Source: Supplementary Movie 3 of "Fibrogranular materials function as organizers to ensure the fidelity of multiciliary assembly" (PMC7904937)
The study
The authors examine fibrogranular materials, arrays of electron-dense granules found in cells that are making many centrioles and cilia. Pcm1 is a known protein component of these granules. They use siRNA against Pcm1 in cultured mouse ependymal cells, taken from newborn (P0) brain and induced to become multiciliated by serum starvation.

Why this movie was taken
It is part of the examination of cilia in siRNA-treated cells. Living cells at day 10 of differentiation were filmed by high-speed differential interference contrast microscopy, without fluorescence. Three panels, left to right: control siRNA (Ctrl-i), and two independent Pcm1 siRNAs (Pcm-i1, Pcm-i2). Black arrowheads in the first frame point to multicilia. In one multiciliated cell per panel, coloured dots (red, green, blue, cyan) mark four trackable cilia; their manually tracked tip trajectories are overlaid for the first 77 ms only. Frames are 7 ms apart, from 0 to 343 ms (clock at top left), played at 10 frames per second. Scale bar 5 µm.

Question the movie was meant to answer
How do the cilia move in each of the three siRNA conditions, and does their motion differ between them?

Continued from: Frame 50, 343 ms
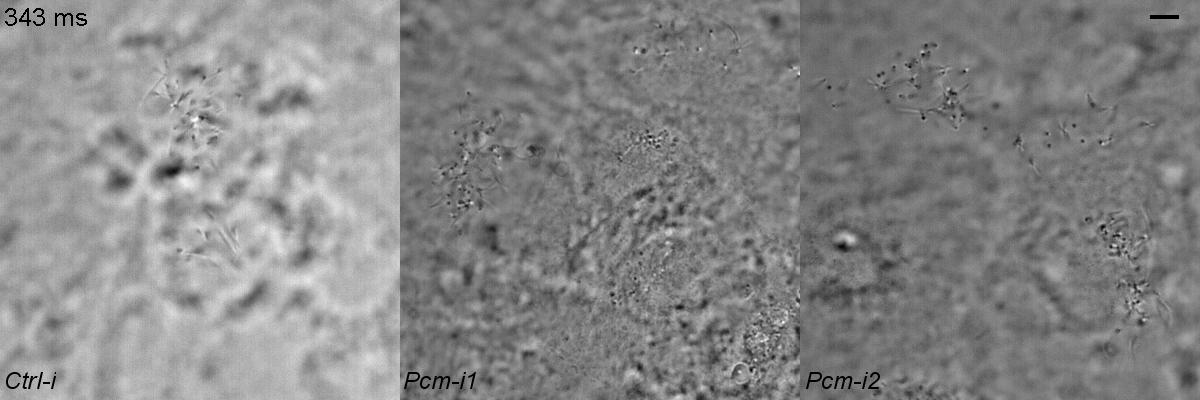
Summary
Each ependymal cilium beats because dynein motors slide microtubule doublets in an axoneme anchored to a basal body, and the sequence of motor activity sets the path. At 0 ms cells in all three conditions already carry multicilia. Control tips cross several micrometres in 7 ms, reverse along nearly the same lines by 28 ms, and enter a second cycle by 56 ms, as expected of planar beating. The upper control tuft's arrangements recur about every 51 ms, near 20 Hz. The lower cell is slower: its stub cluster recurs at 14, 70, 133, 189, 252 and 315 ms, about every 60 ms, or 17 Hz.

In the marked Pcm-i1 cell, tips move more slowly along clockwise arcs. By 70 to 77 ms two have come round, giving about 13 to 14 Hz, while two arcs stay open. Later arrangements of the tuft tend to recur after about 77 ms, so the slow rhythm persists. A second Pcm-i1 tuft moves with a similar 77 ms period, while other Pcm-i1 cells are nearly still. The marked Pcm-i2 cilia stay still from 0 to 343 ms, more than six control cycles, while cilia in lower cells keep bending. Cilia can thus form after Pcm1 siRNA treatment yet move abnormally.

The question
Motion differs between conditions. The marked control cilia beat back and forth, the marked Pcm-i1 cilia rotate more slowly, and the marked Pcm-i2 cilia are immobile. The tracks from 7 to 77 ms show the first two patterns, with control reversals and Pcm-i1 arcs already present at 28 ms; the unchanged Pcm-i2 tuft at 84, 231 and 343 ms shows the third. For these marked cells the answer is clear. For the conditions as a whole it is partial: few cells are shown and only four cilia per panel are tracked, one of the control tips reversing about twice as often as the rest. Both siRNA cultures contain moving and nearly still cells, so neither rotation nor paralysis belongs to one siRNA. The moving lower Pcm-i2 cells are not obviously slow, with arrangements that recur weakly after about 42 to 56 ms, but whether their strokes are planar cannot be told.

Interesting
First, neighbouring cells in the same siRNA culture differ: in Pcm-i2 one tuft is paralysed while others bend, and in Pcm-i1 two tufts move near 13 Hz while most cilia of the cells between them stand still. I am confident of the variation; graded knockdown or variable axoneme assembly is a guess. Filming cells, then staining them for Pcm1 and axonemal proteins, would test it.

Second, all four tracked Pcm-i1 tips turn clockwise in this view, as do four tracked tips in Pcm-i1 cells expressing Centrin1-GFP in a companion movie of the study, where cells expressing RNAi-insensitive GFP-Pcm1 beat back and forth instead. That rescue supports a true Pcm1 effect. In mouse ependymal cilia, complete central-pair loss gives rotation at a frequency similar to normal (PMC8490363), so the slower rotation here may involve more than the central pair. In Pcm1-null mice, ependymal cilia have missing doublets and fused axonemes, and in culture beat slowly without coordination (PMC9998092). The cause in these cells is still speculative; electron microscopy of cross-sections would test it.

Third, ciliary bases look more dispersed in the marked Pcm1-siRNA cells than in the compact control tufts, perhaps reflecting altered basal body placement. Pcm1-null ependymal cells do have disturbed basal body positioning (PMC9998092), but my confidence here is low, because cells and focus differ. Basal body staining could measure spacing and orientation across many cells.

